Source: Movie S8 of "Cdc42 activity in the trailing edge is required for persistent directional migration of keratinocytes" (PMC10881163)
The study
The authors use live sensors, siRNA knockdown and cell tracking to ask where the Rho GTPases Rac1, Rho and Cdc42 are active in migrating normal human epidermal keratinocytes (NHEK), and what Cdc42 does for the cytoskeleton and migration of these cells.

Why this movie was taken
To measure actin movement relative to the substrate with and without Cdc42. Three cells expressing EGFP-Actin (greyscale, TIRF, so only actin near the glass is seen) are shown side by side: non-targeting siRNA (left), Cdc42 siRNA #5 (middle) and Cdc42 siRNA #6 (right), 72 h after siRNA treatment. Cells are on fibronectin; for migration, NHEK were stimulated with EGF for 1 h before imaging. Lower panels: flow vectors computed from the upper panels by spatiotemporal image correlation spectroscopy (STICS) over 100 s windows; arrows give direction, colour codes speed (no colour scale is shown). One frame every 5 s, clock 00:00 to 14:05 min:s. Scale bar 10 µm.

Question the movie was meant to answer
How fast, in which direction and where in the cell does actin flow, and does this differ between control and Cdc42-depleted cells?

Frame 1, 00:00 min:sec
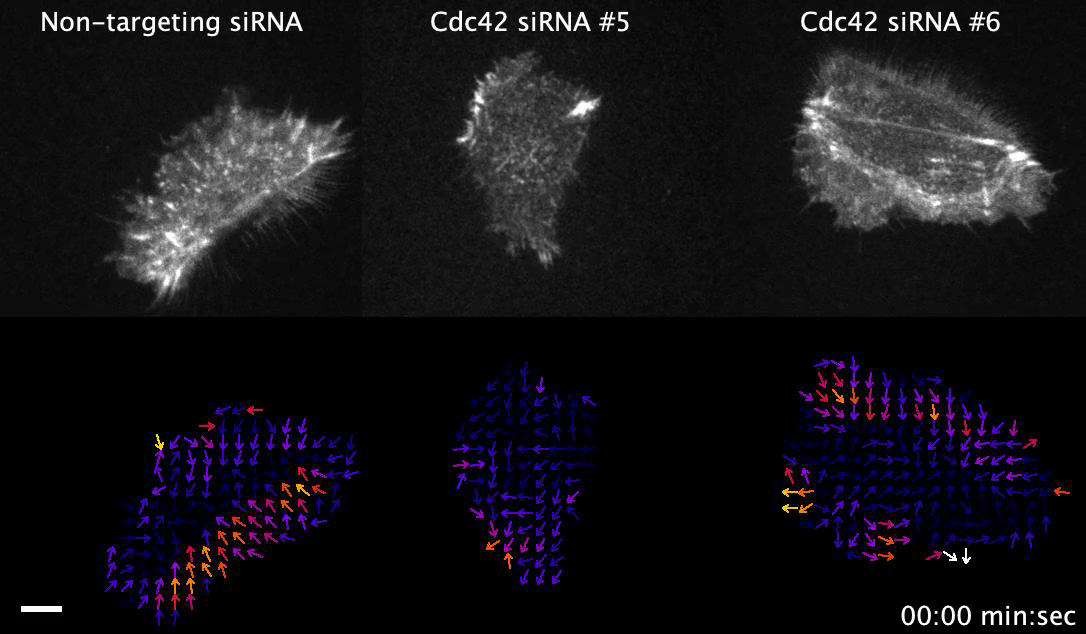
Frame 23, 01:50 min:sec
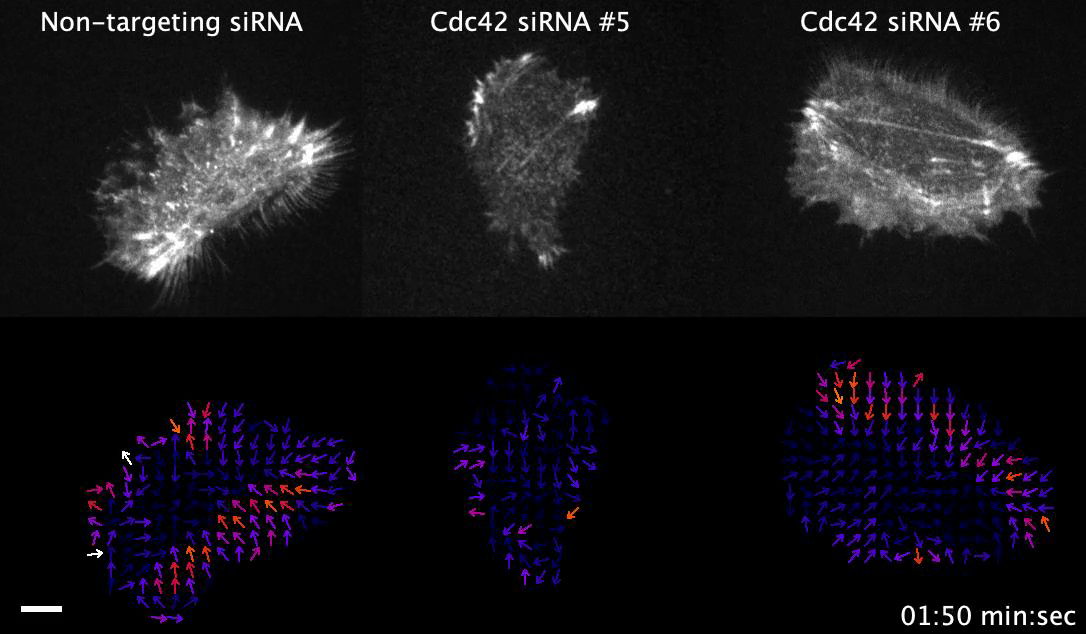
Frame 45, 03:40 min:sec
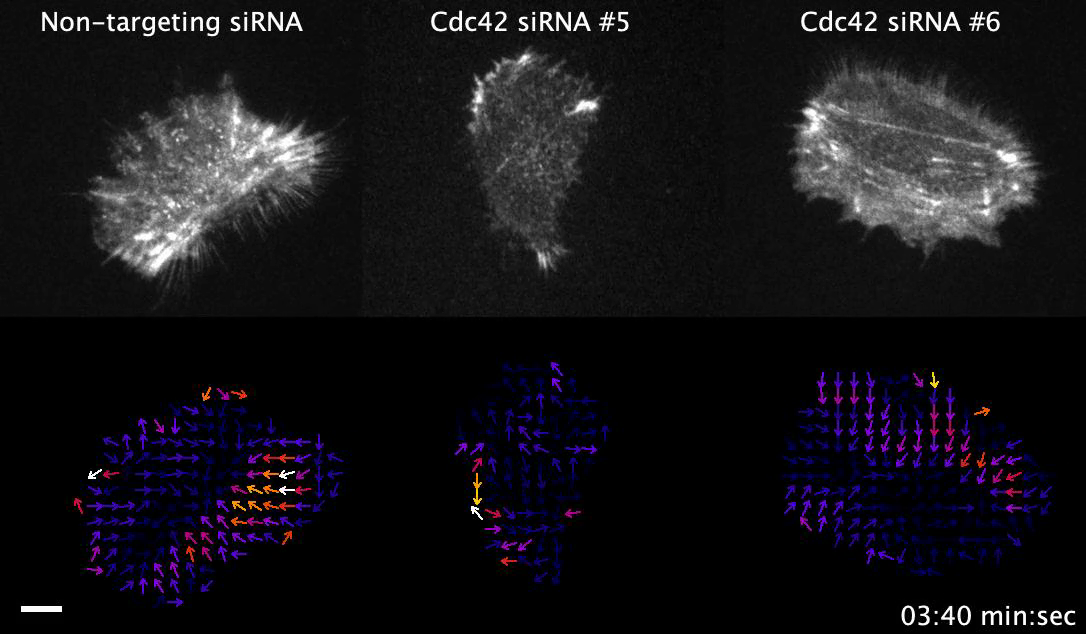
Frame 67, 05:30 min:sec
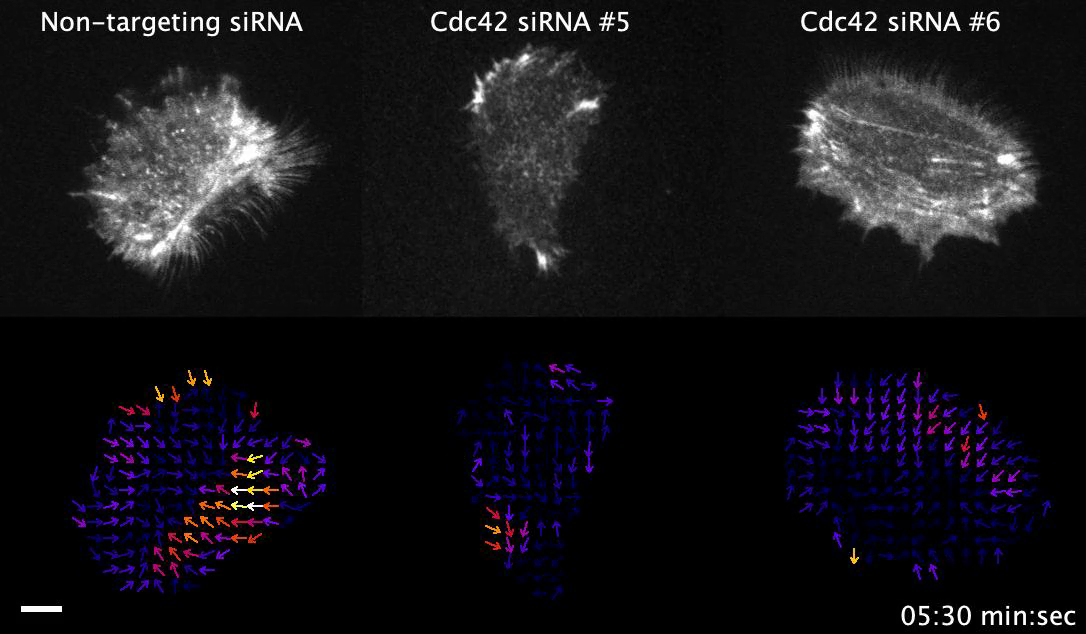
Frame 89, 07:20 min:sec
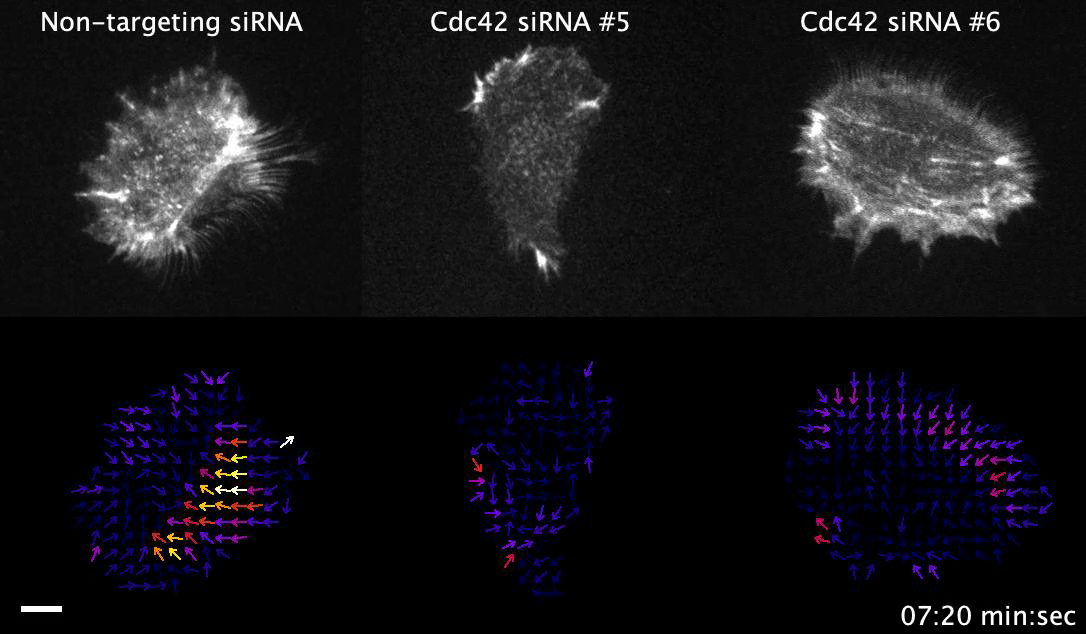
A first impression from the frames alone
The supposed rear of the #6 cell may be an assembling edge with a slipping clutch. Frames: fine actin streams inward from the fringed margin for the whole movie (about 3 µm/min in the notes) while that edge stays nearly in place. The opposite margin advances with slow flow behind it. Established: an edge that stays put while actin leaves it must be resupplied, and weaker coupling to adhesions gives fast flow with little protrusion. Inference: the fringed side may not be a passive contracting rear. It may treadmill, with assembly balanced by retrograde flow, so one cell holds a slipping edge and a gripping edge. If so, Cdc42 loss could affect coupling at one margin more than flow speed. Actin delivered from above the TIRF layer is an alternative source. There is one cell and the knockdown level is unknown.

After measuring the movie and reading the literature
Cell rear feeds actin inward while barely retracting
In one skin cell treated to remove Cdc42, a fine actin component runs inward from the back edge at about 3.6 µm/min while most actin signal there and the edge itself move at about 0.2 µm/min; one untreated cell of the paper does much the same, so this looks like ordinary keratinocyte rear behaviour and not a clutch defect.

The test that would settle this, photobleaching or an assembly and adhesion label at both margins, cannot be run on these movies. What can be measured supports the observation, limits it, and speaks against the Cdc42 part.

In 1 cell (#6), a fine actin component moves inward from the fringed margin at about 3.6 µm/min, from micrometres outside the bright band to its middle, then slows to about 1.2. The edge retreats at 0.18 µm/min. Frame shuffling abolishes the signal, planted flow is recovered and motion is mainly normal to the edge. The limit is that most actin signal in the fringe is slow: without removal of static signal, or with only the movie mean removed, the best speed is 0.2-0.6 µm/min. So a fast, weaker component runs through slower material. The opposite margin advances in bursts averaging 0.64 µm/min, and flow behind it is slow or ill defined.

The edge-following band does not empty; it brightens from 62.6 to 69.9 over the movie. If the streaks are moving material, they must be resupplied near the edge. Polymerisation is the likely source but is inferred; a travelling assembly pattern over slow material is not excluded.

The clutch proposal finds no support. One untreated actin cell in Movie S4 pairs flow of 2.6-3.0 with edge retreat of 0.19-0.20 µm/min. The other siRNA cell, #5, shows no coherent inward band. The non-targeting cell retracts faster, and its fine flow cannot be separated from sweeping bundles. The pairing is thus seen in 1 of 2 siRNA cells and 1 of 2 controls. No movie opened has an adhesion marker, so slipping and gripping cannot be told from different assembly rates.

The core idea is already in the paper: filaments polymerise at the trailing edge, N-WASP is there, push and pull combine, and Fig. 2A shows inward streaks from a nearly fixed rear in a control cell. The balance of polymerisation and flow around the perimeter is an established keratocyte model (PMC3086868).

What remains is a caution about measurement. The published arrows in the #6 fringe region, as decoded, are far below the streak speed, while they may describe the slow component fairly. Whether the reported fall in net flow reflects fine flow or bundle sweep needs reanalysis of all the authors' cells. One treated cell with unknown residual Cdc42 cannot say.

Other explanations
1. Cdc42 loss weakens the clutch at one margin. The needed test (paxillin or traction at both margins, many cells) is not available. For: #6 has a larger gap between flow and retreat than the S8 control. Against: the S4 untreated cell has the same pairing (2.6-3.0 against 0.19-0.20), and #5 lacks it. Flow minus assembly sets edge speed without fixing friction. About 0.07.
2. Passive contraction only. Against: the fast part would travel about 50 µm in 14 min, the edge retreats about 2.5 µm, and the band is not depleted. For: the slow, dominant part moves about as fast as the edge, so passive retraction can account for that part. About 0.08 as sole explanation.
3. Delivery from above the TIRF layer. Streaks already run in thin fibres 3-5 µm outside the band, which argues against it there, not within the band. About 0.1.
4. Travelling assembly pattern over slow material. Strengthened by the slow component and not excluded. About 0.15.
5. Sideways fibre motion or analysis artefact. Small tangential speed, shuffle and planted controls. About 0.02. These overlap and do not sum to one.

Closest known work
PMC10881163 (source, opened): same flowing, polymerising rear in control cells; no balance of flow against edge speed. 
PMC3086868 (opened by passages), nearest independent: in fish keratocytes, edge motion at each perimeter point is polymerisation plus retrograde flow; flow rises with weak adhesion and is predicted fastest at the rear. Same logic; other cell type, no Cdc42. 
PMC2535565 (opened by passages): fast lamellipodial flow 0.5-7 µm/min and slower flow behind adhesions; similar fast-to-slow profile, at spreading or leading edges. 
PMC3281045, PMC12517506 (abstracts only): steady assembly-disassembly treadmills. 
Mohl et al. 2012 (cited for keratinocyte rear flow): searched for, not found, not read. 
Left as new: only the numbers for one siRNA cell and the gap between them and the published arrows.

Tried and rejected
Dense correlation run returned nothing and was rewritten. Single-line estimates had outliers of -1.0 and 1.2. Whole-movie-mean or no static removal gives 0.2-0.6 in the #6 fringe; a plain 2D correlation gives 0.03. Outward peaks at the lobed edge are the protruding boundary. Short windows at the control rear of S8 give 3.2-4.4 at scores of 0.07-0.09, and 3.2-4.8 outside the edge late at 0.09-0.10: too weak to use, but fine flow there is not excluded. My earlier statement that the band lost brightness was wrong; it came from a fixed strip, corrected in a check.

